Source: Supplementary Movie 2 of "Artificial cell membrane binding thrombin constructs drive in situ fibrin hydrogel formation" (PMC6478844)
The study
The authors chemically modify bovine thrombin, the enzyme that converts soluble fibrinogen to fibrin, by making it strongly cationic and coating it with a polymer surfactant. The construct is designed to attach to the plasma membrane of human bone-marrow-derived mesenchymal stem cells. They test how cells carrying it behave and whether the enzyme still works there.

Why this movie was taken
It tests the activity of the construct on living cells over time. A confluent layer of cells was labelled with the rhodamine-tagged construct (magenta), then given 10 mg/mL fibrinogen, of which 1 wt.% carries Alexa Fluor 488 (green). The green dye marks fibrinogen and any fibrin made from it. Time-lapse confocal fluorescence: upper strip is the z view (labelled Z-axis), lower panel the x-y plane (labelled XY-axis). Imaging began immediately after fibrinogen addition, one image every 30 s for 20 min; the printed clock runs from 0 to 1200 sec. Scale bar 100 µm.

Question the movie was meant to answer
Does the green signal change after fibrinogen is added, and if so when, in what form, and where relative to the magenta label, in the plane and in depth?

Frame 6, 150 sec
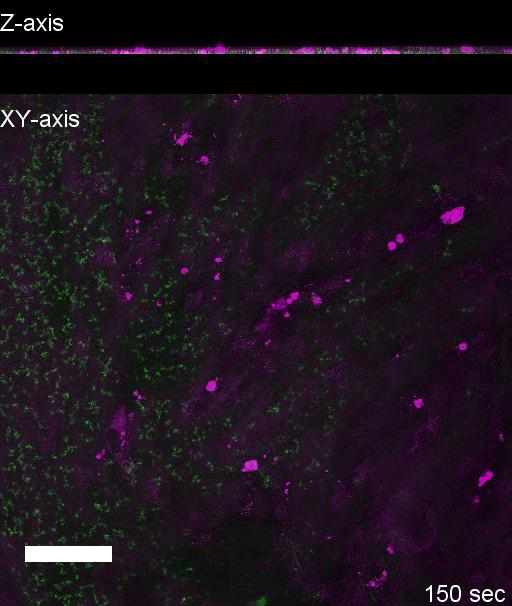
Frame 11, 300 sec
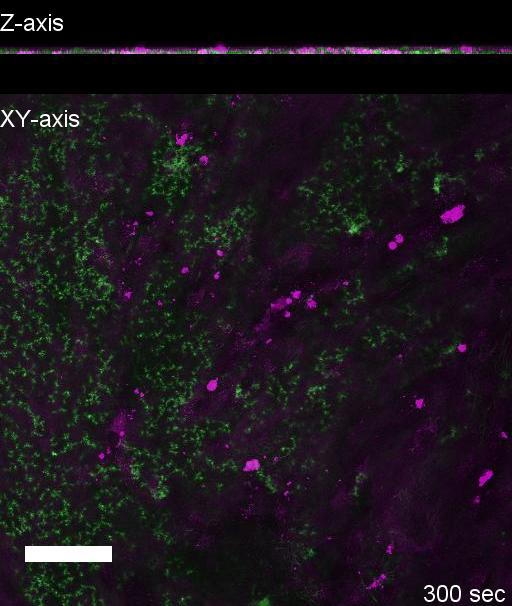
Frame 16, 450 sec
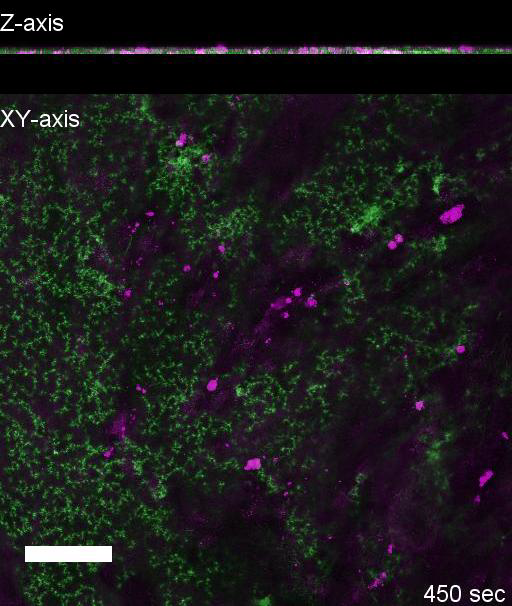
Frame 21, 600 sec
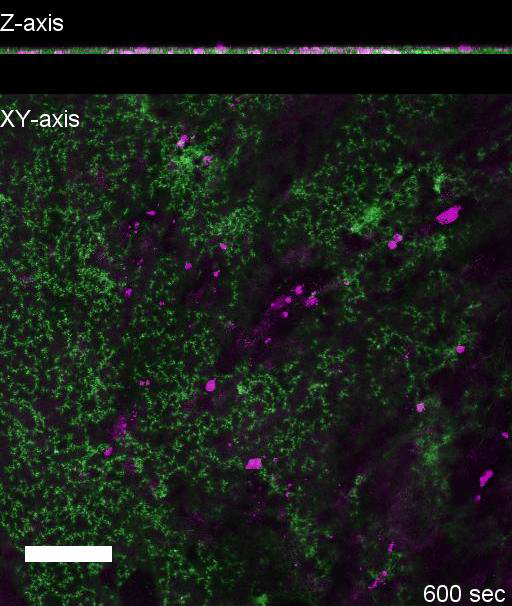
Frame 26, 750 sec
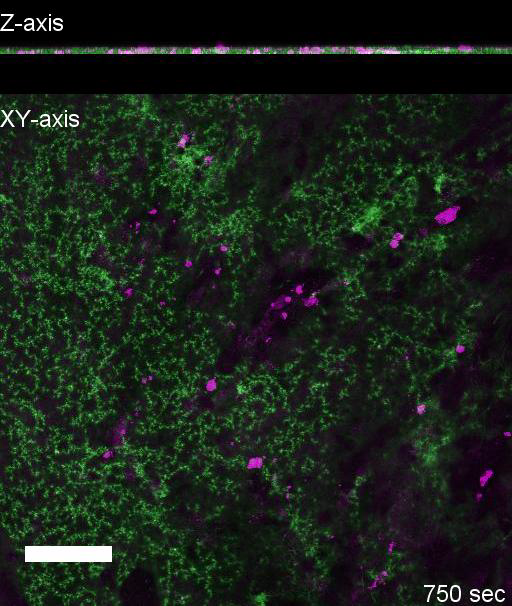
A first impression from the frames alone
Fibrin starts over weakly labelled stripes and low in the construct layer, not on its upper face. The frames show the first Alexa 488 specks over dim stripes as much as, or more than, over labelled ones. In depth the signal begins low in the construct band and thickens upward to about its height. Fibrinogen was presumably added from above, and the construct clumps bulge upward, so upward is probably apical. Enzyme only on the apical membrane would be expected to clot from the top. Inference: much of the first fibrin may form in gaps between or beside cells, on basal membrane, or on cationic construct adsorbed to the substrate or matrix. The later cell-like dark ovals fit fibrin forming around cells rather than evenly on them. Later fibrin movement with the cells argues for some cell attachment. Coarse z resolution could mimic the bottom-first order.

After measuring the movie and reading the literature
Where the first fibrin forms stays unresolved
Fibrin appears first at the lower edge of the movie's depth strip and ignores how strongly the sheet is labelled, but the strip is a reversed side-on projection whose cell-top side is unknown, so it cannot show that clotting starts under or between the cells.

What cannot be settled comes first. Deciding which cell face clots first needs a depth stack with the coverslip marked, or fibrinogen on construct-treated cell-free plastic. Neither exists among the paper's movies: one lacks fibrin, one is an endpoint and one has suspended cells.

The first reader proposed that fibrin begins over weakly labelled stripes and low in the sheet, and inferred active enzyme in gaps, under cells or on the dish.

In the plane, only "as much as" survives. Just 2 of 9 dim patches hold more specks than their surround at 60 s. Across 1,108 tiles, onset is unrelated to initial rhodamine once position is removed (-0.05, inside the shifted-map null), although the same measure recovers a planted dependence. What does predict onset is the smooth green of the first frame, low over thick clump-bearing cells and toward the right edge. I infer soluble fibrinogen excluded by cell bodies: fibrin appears first where the imaged volume contains solution. Illumination or tilt could add to this. The stripes are not evidently gaps, since the phase image shows a confluent sheet.

In depth, the order is in the pixels: the lowest two slices lead in 73 of 73 strip columns. The layer itself shifts upward by 0.62 slice, but green rises 1.85, so drift is not the whole cause. Late green reaches the magenta edge in only 35 of 73.

What the strip represents limits all of this. It is not a section aligned with the panel below. Its magenta profile matches the panel projected across x and reversed in y (high-passed r 0.83 at the first frame, against at most 0.24 otherwise). Each column therefore pools early and late regions and cannot place fibrin against a particular cell. The strip is also cut off at its lower edge.

Its polarity is unmarked. Green already present at 0 s is stronger in the lower slices in 73 of 73 columns, even at matched rhodamine (31 grey levels at the bottom, 1.5 at the top). If this is fibrinogen solution, the medium lies at the strip's bottom and "low" may mean the cell tops. Upward-bulging clumps and an unknown black level speak against this, so I hold it only slightly above even.

The paper already states growth from cells in x-y and z and attributes fibrin in acellular areas of another culture to plastic-bound construct. Basal or matrix nucleation here remains possible but has no specific support. All counts come from one field of one movie.

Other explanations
1. Fibrin starts on basal membrane or construct stuck to plastic or matrix (15%). For: the paper infers that plastic-bound construct nucleates fibrin in acellular areas of another culture; the bottom-first order in 73 of 73 columns fits IF strip-bottom is the substrate. Against: starting green suggests the opposite polarity, and the lower edge is cropped. Untested, not excluded.

2. First fibrin marks cell-free gaps, the dim stripes (5%). For: 2-3 of 9 dim patches lead. Against: 6-7 of 9 do not; the paper's t=0 phase image shows a confluent sheet (not registered pixel by pixel).

3. Bottom-first order is only drift, blur or display effect (15%). For: 0.62-slice layer shift, six coarse slices, projection, unknown contrast curve. Against: green moves about three times farther, in 72 of 73 columns; slice time courses are not one shared curve (singular values 918 and 118), although a display curve could also do that.

4. Fibrin not caused by the construct, for example serum-driven. Against: the paper reports none on unlabelled cells without serum in 60 min. The missing link between rhodamine and onset counts against simple dose control by visible label, but that label may include internalised or inactive enzyme.

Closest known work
Nearest, opened: PMC6478844 (source). Same system; already reports growth in z and plastic-bound nucleation. Left as new: only the bottom-first order within the strip and the absence of a link between label brightness and onset, neither with an established cause.

- PMC4831191 (opened by passages): fibrin over endothelial cells by confocal; fibres differ near cells and are uniform about 15 µm away. Same: fibrin varies with height over a monolayer. Differs: soluble thrombin, other cells, no onset order.
- PMC13378473 (opened by passages): thrombin bound to gelatin microgels makes fibrin halos extending into gaps. Same: immobilised thrombin, fibrin spreading from a surface. Differs: no cell membrane, imaged at 24 h.
- PMC12283144 (abstract opening only): clotting starts on activated platelet surfaces with uneven fibrin density.
- PMC4557285 (search listing only): earlier membrane-binding protein-surfactant complexes; myoglobin, not thrombin.

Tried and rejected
- Strip columns matching the panel's drawn x axis: rejected, magenta r 0.12-0.21 against 0.72-0.83 for reversed y. Green supports it less strongly (0.30-0.54 against at most 0.18).
- A 12-pixel offset was a cropping effect; the true offset is 2.
- A dim-stripe preference: not found by tiles, specks, terciles or patches.
- Drift as the whole cause of the depth order: insufficient.
- Whether the panel is one slice or a z-projection: not settled.
- Whether fibrin moves with cells: tile shifts from frame 21 to 41 broadly agree in green and red, but green bleeds into displayed red, so this is weak.
- The late dark ovals were not measured separately.

